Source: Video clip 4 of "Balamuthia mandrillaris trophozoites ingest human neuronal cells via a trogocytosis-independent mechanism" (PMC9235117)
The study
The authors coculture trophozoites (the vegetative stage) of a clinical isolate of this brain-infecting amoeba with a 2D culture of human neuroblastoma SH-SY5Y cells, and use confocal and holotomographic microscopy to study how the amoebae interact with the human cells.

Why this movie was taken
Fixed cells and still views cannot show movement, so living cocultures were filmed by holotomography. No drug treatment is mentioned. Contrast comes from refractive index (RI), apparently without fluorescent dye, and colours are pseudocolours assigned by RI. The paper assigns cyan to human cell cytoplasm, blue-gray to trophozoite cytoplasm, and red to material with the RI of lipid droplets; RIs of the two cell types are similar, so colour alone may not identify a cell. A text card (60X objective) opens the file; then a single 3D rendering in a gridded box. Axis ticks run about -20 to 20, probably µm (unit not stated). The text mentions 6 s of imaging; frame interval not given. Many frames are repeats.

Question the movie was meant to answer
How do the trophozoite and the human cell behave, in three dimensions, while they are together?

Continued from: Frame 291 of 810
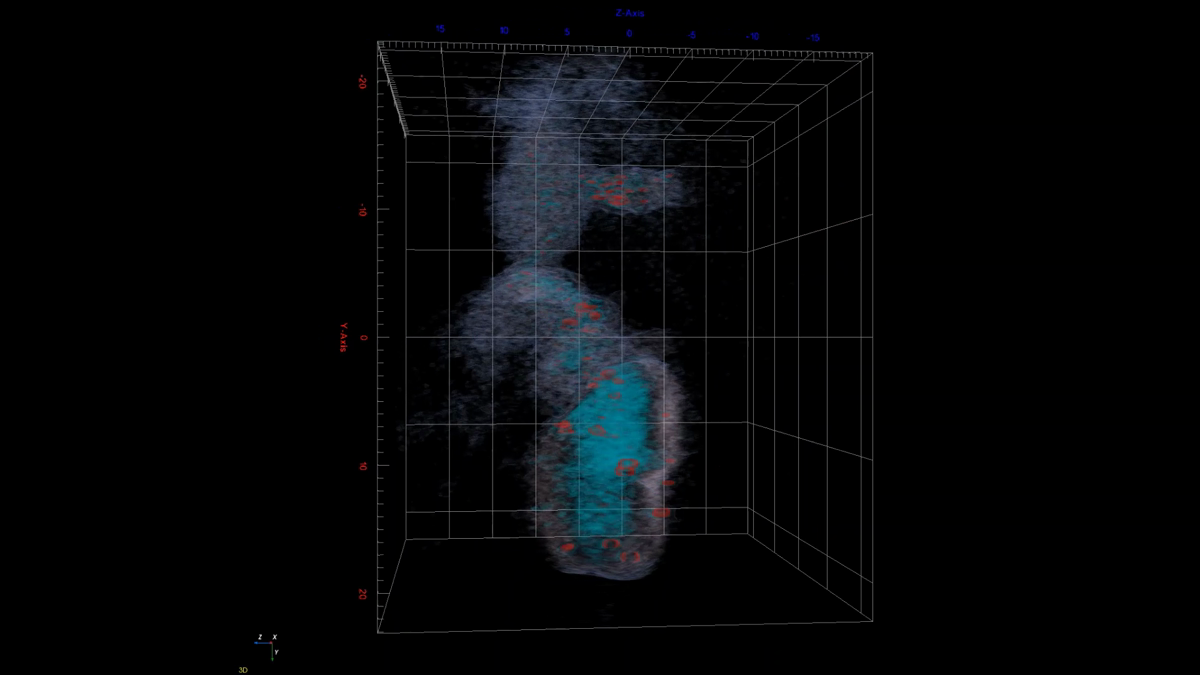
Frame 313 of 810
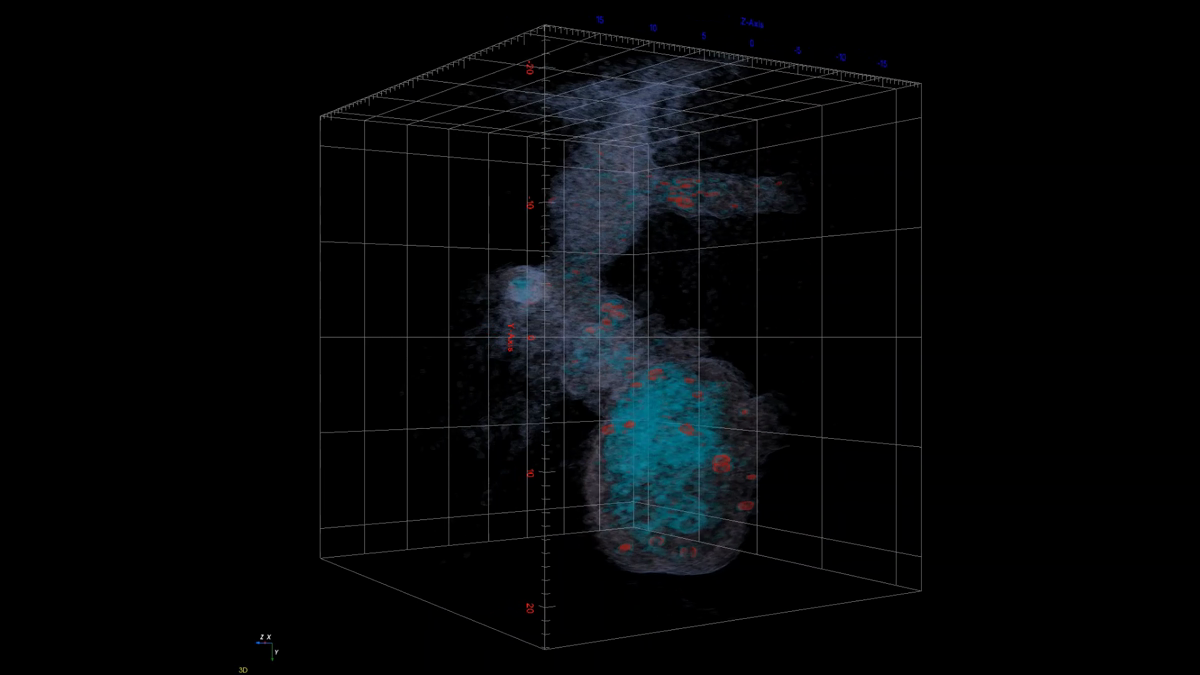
Neither cell visibly moves; the continuing turn mainly refines which processes belong to which cell. The long arm is now seen almost end-on as a compact round profile with a denser centre, so it is a slender, roughly cylindrical process. Its brightening comes from looking along its length, not from material gathering there. It lines up beside the trophozoite's waist, away from the rounded cell, which tips me toward a pseudopod, although a neurite from a cell outside the volume could still cross there. The droplet-bearing upper arm stays joined to the pale body, also consistent with a pseudopod.

The bridge still reaches the rounded cell's shoulder without a clear gap, so contact holds from another angle. The dense core now looks broad and blunt-topped, which weakens my earlier suggestion that its slanted face was pressed by the amoeba. The pale rim still surrounds it, so peripheral cytoplasm and an amoebic wrapping both remain possible, with no visible breach or transfer.

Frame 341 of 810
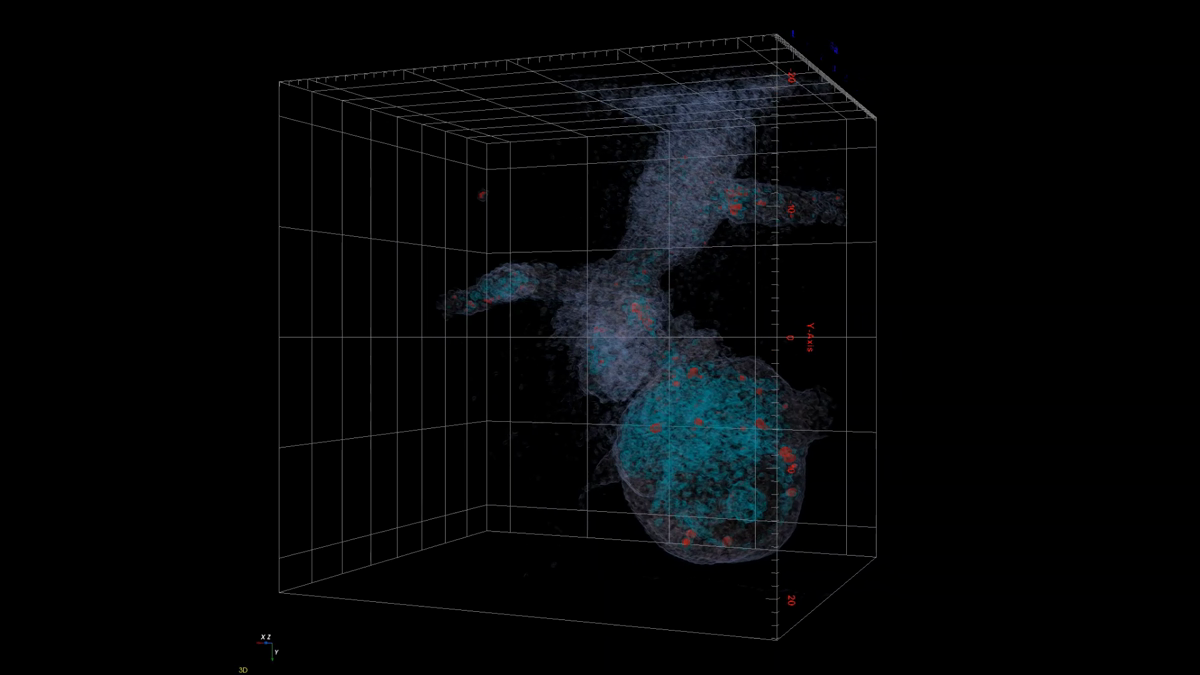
Neither cell visibly moves or reshapes; the turn mainly shows where one cell ends and the other begins. The probable trophozoite's lower part now reads as a blunt, rounded lobe seated on the shoulder of the rounded cell, whose thin outline runs smoothly between the lobe and its dense core. That favours two cells pressed together with the human surface intact, and weakens my suggestion that amoebic material wraps the core. The pale rim is also thinner from this side, so it is probably dilute peripheral cytoplasm, perhaps widened by blur along depth.

The long arm, no longer end-on, tapers away from a dense swelling and joins the trophozoite's waist through a pale neck, which supports a pseudopod. The upper arm ends abruptly, probably at the edge of the imaged volume, so it may continue and a neurite is harder to exclude than I implied. A small round body within the human cell's core could be a nucleolus or a vesicle.

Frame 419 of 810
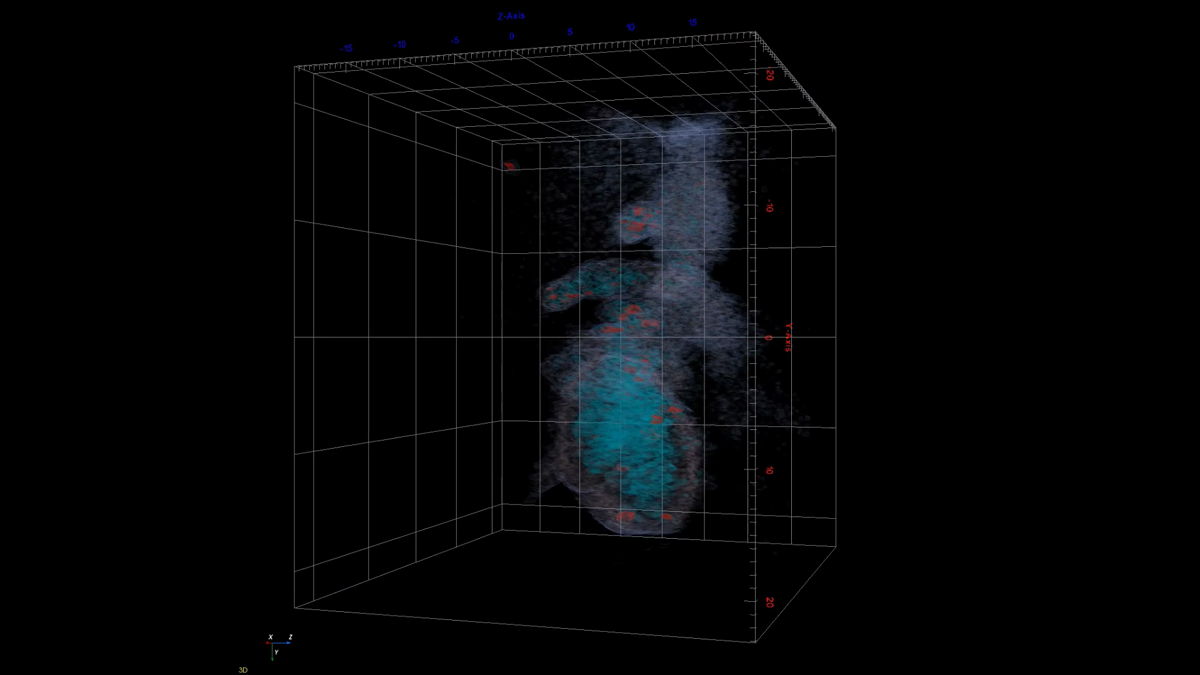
Neither cell visibly moves; the turn instead changes how the junction is understood. What I called one blunt amoebic lobe at frame 341 separates into a small, rounded, droplet-bearing lobe close to the rounded cell and a paler body that flares beside its shoulder at another depth. The long arm, with its dense, droplet-rich core, lies nearer the depth of the lobe and rounded cell than of the pale column. It and the lobe could therefore be human, a neurite and a bleb for instance, which weakens my pseudopod reading, although the arm's base still meets the pale waist. The upper arm, passing through end-on, stays joined to the pale column.

Contact thus probably runs through this droplet-bearing bridge, with the pale body alongside. The spherical inclusion persists across several angles within a less dense patch, as a nucleolus in nucleoplasm might. Because Balamuthia nuclei also have prominent nucleoli, it cannot settle the rounded cell's identity.

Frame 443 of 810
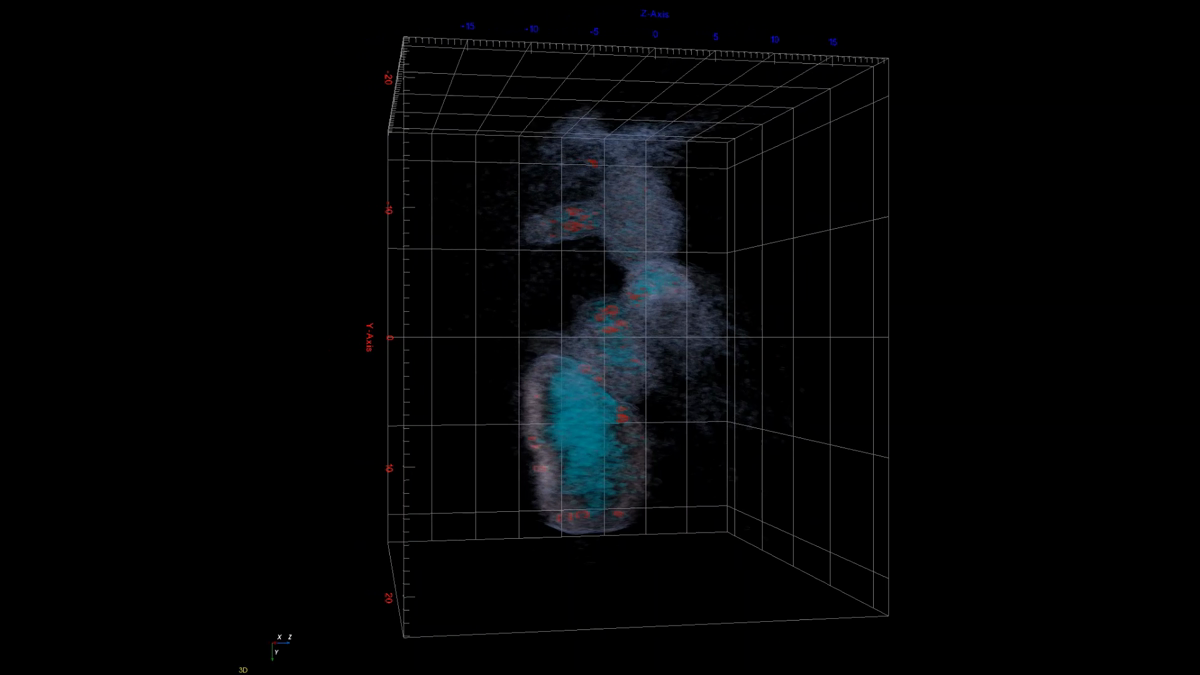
Neither cell visibly moves or reshapes; the turning view mainly clarifies how they are stacked. The long arm, again nearly end-on, lines up with the trophozoite's waist and away from the rounded cell's depth. At frame 419 I placed it nearer that cell, but I was probably misled by seeing its length obliquely, so a pseudopod again looks more likely than a neurite. The droplet-bearing lobe forms a slanted bridge from the waist to the rounded cell's shoulder, with no clear gap, so the probable amoeba appears to lean on its neighbour from an offset depth. Which cell owns the bridge is still unclear.

The rounded cell is flatter in depth than it is long, and its far face from the bridge is straight with a sharp, dense rim. That face could be its attachment to the substrate, and the upper arm reaches toward a similar depth, as an anchoring pseudopod might. The rim remains continuous, with no visible breach or transfer.

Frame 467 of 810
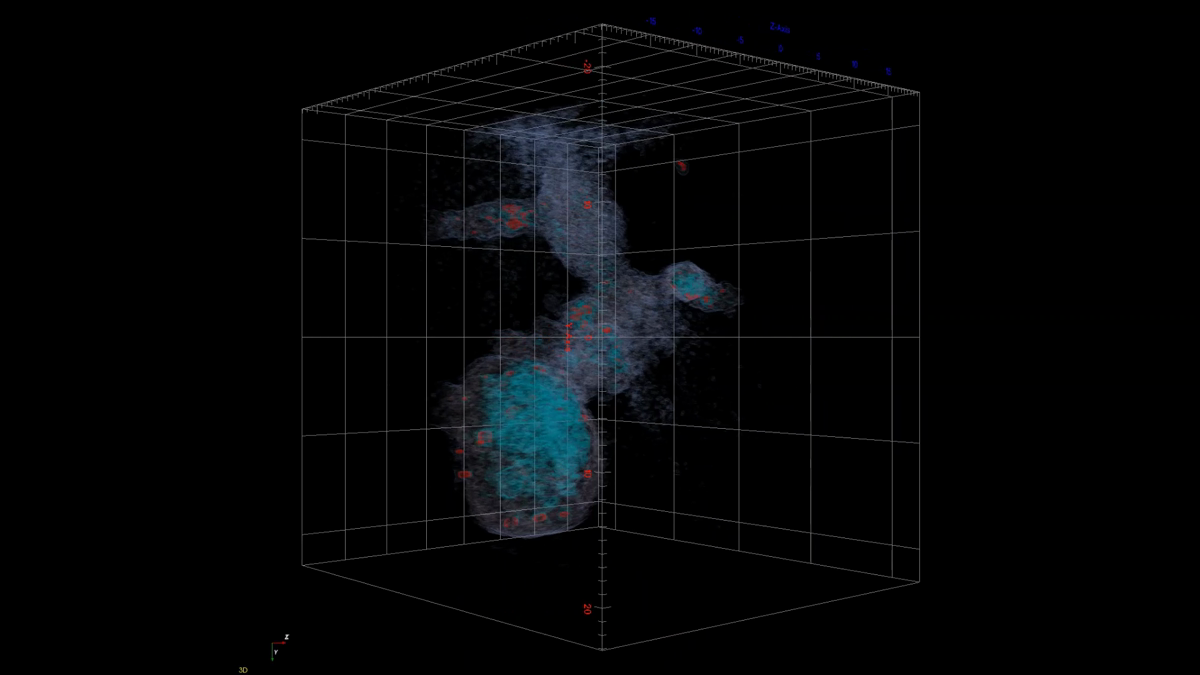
Neither cell visibly moves or reshapes; the turn mainly strengthens the view that the probable trophozoite is one branched body leaning on its neighbour. Its pale column now runs through the narrow waist into a broad pale band that reaches the rounded cell's shoulder without a clear gap. The droplet-bearing lobe lies along this band, so the bridge is more likely amoebic than it seemed, although the lobe and the pale flare overlap from this angle and a human bleb could still be hidden there.

The long arm swings clear of the waist, and its dense swelling stays joined to the pale flare just below, which also favours a pseudopod. The rounded cell's far rim fades as its face turns toward us, so the "dense rim" at frame 443 was largely a thin surface seen edge-on, consistent with a flat, possibly substrate-facing membrane. The dense core remains enclosed, with no visible breach or transfer. One droplet-range speck now stands clear of the column, so it is probably extracellular.

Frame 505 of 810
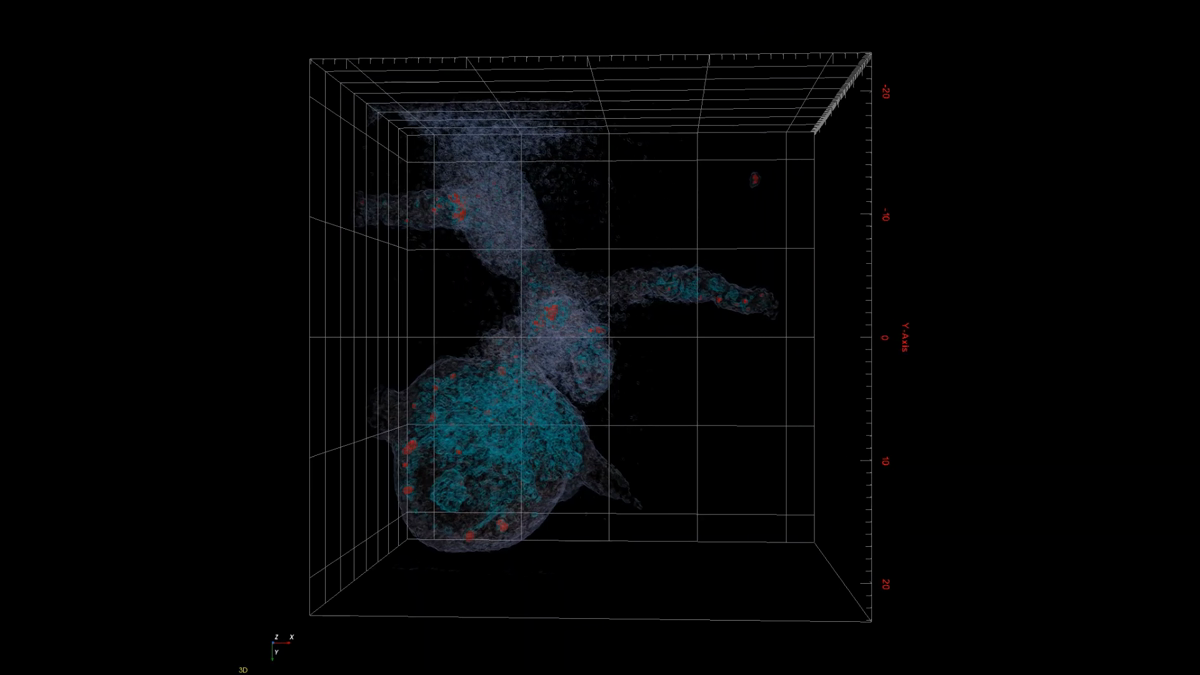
Neither cell visibly moves or reshapes, and as the turn comes round to nearly face-on, the arrangement matches the one seen when the volume first appeared. This section may therefore be one captured moment viewed from many sides, so a lack of movement cannot mean the cells are at rest.

The probable trophozoite's waist again seems to open into one blunt mass, with a curved, droplet-bearing lobe on one side facing the rounded cell across a narrow cleft, as two closely apposed membranes would. The pale flare I separated from that lobe at frame 419 now lies along the same line of sight, so their merging here is probably overlap and does not show that the lobe is amoebic; a human bleb remains possible. The long arm joins the waist through a thin, pale neck and carries denser material and droplets farther out, consistent with a slender pseudopod, though a neurite is not excluded.

The rounded cell keeps its smooth outline, short tapering process and enclosed spherical inclusion, with no visible breach or transfer.

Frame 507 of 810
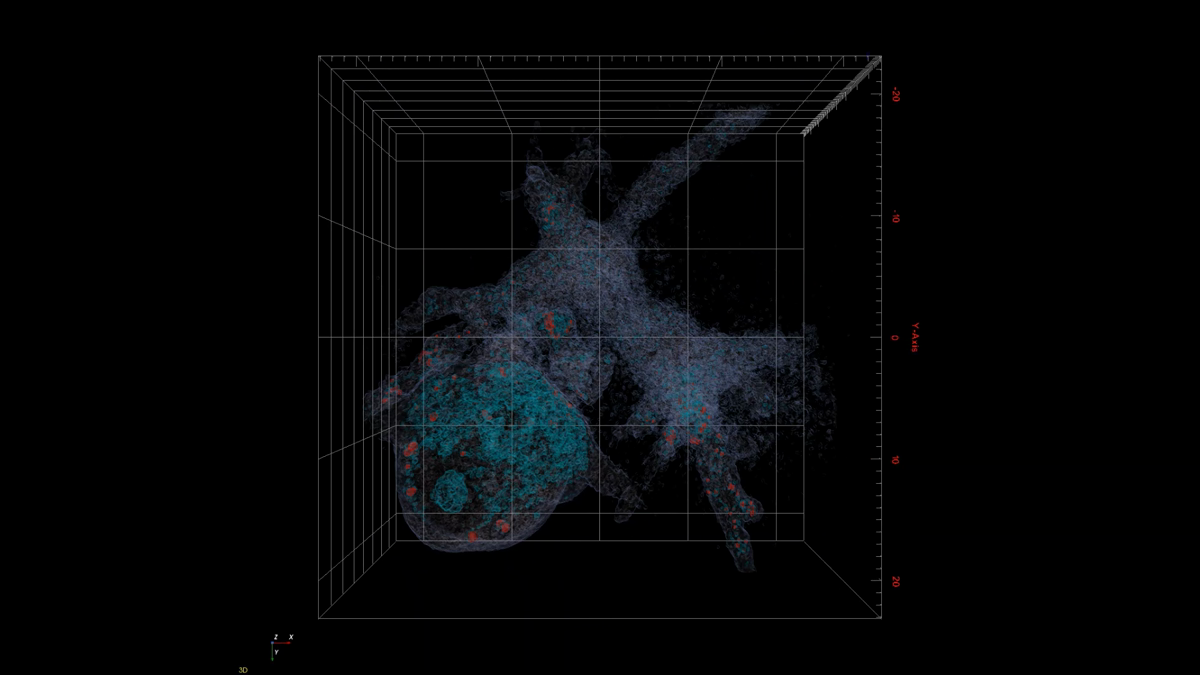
The trophozoite's whole body has a different arrangement from one view to the next, while the rounded cell has barely changed. The viewing angle is nearly the same, so this is real remodelling, seen as an abrupt jump to another time point; this step alone does not tell whether it is later or earlier than the turning view, or by how much. In place of the pale column there is a broad, branched body beside the rounded cell, with a long arm, several short arms and a droplet-bearing process on its far side. Actin-driven extension, with cytoplasm flowing between branches, probably underlies such different shapes.

The long arm of the turning view is absent here, so it was probably a pseudopod rather than a neurite, and the mobile body is the amoeba.

The rounded cell keeps its dense core, spherical inclusion, droplets and tapering process, which supports its being human. A small lobe at its shoulder is also nearly unchanged while the rest of the amoeba differs. That would fit an anchored part of the amoeba, but equally a bleb of the still human cell. A pale, droplet-bearing process lies along the opposite side of that shoulder. There is no clear drag, breach or transfer.

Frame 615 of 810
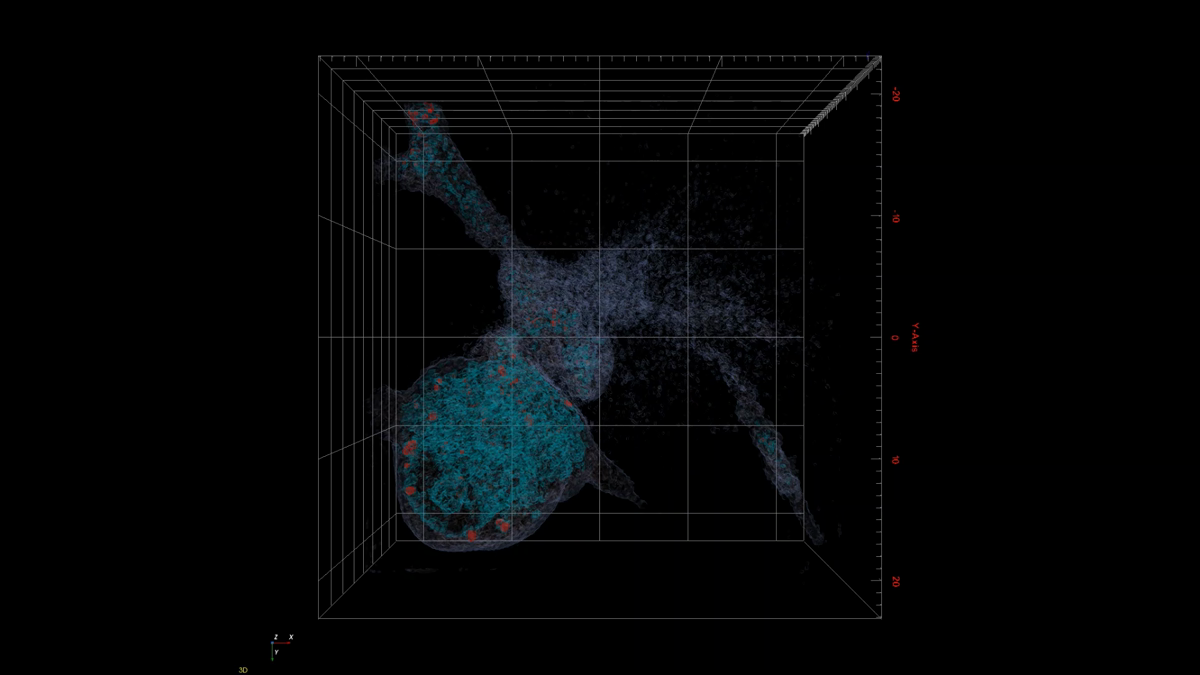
The trophozoite keeps remodelling beside an almost motionless human cell. It draws in the droplet-bearing process and short arms on its far side, then the process lying along the rounded cell's shoulder, while its long upper arm takes up denser, droplet-range material right to where the imaged volume cuts it off. That arm then gives way to one leaning the opposite way, thin and pale at first, then thick, forked and droplet-tipped, as if cytoplasm had flowed into it; whether it swung or was replaced is lost between steps. Actomyosin contraction probably drives this flow. A new slender process lies on the far side, while the body there turns faint, either thinning or moving out of the resolved depth. The amoeba shows in five distinct volumes here, each held for the same length, so the order is clear but the real interval is not.

The blunt lobe at the human cell's shoulder stays within about half a unit of its place. A foothold would do this, but so would a bleb belonging to the still human cell. In other cultures trophozoites do stay attached on one side while their branches move [PMC11218984].

The human cell keeps its outline and tapering process, with no clear drag, breach or transfer. Its dense-range signal rises through the whole core, including the patch around its inclusion, so local injury is a poor explanation. In one volume droplet-range specks scatter through the side facing the lobe, and they are nearly gone by the next; so brief a change is more likely index fluctuating around a threshold than lipid forming or arriving.

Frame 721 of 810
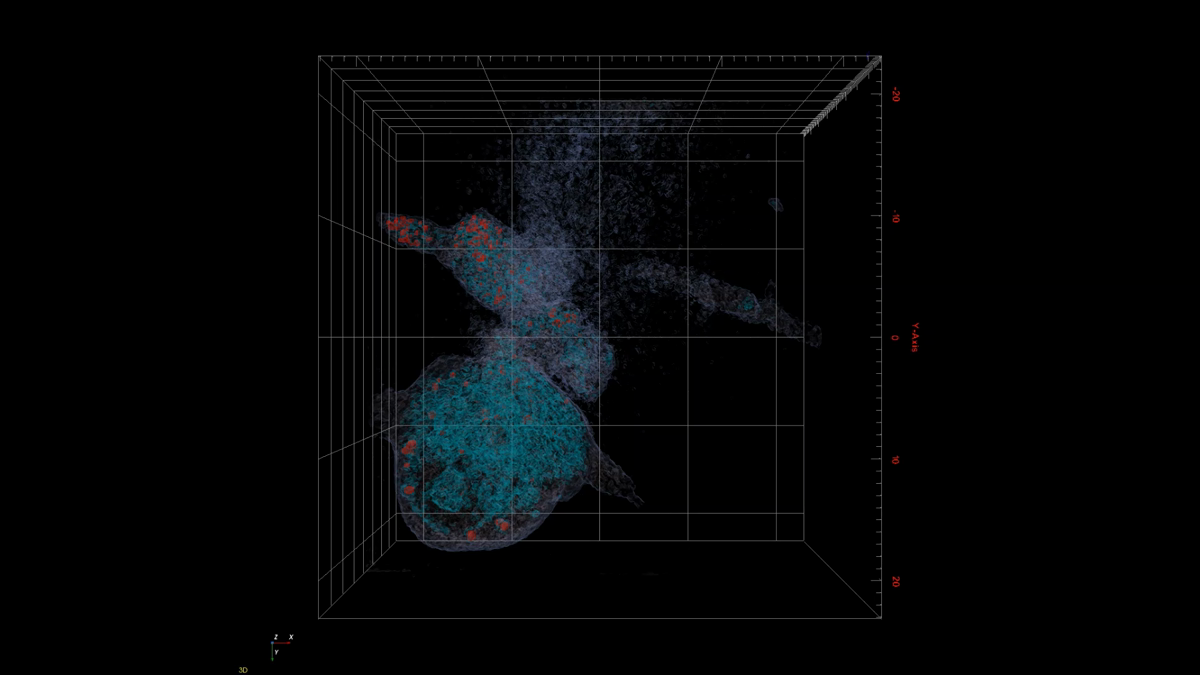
The trophozoite reshapes its free branches while the human cell and the lobe at its shoulder stay in place. Its forked arm first thins at the old tip as dense, droplet-range material appears near its base with a short side prong; the prong then withdraws and the arm shortens into a droplet-rich lobe with a stub pointing sideways. The visible droplet-range signal in the amoeba rises several-fold as the arm thickens and shortens, so this is more than the same droplets changing place. Actomyosin contraction could draw granular cytoplasm in and compact it, or material could enter from parts of the amoeba outside the imaged volume or its sharpest depth. Nothing visibly crosses from the human cell, so it need not be a meal. Meanwhile, a faint, broad column builds away from the contact, and the slender far-side process swings stepwise from beside the human cell to nearly straight outward, suggesting a free, searching pseudopod.

The blunt lobe stays at the shoulder behind a sharper waist, as an adhesive foothold would, though a still human bleb would look the same. The human cell shows no drag or breach, and the dense-range signal in its core and around its inclusion changes little. The amoeba's body now approaches the shape in the turning view, so the series probably restarted at frame 507.

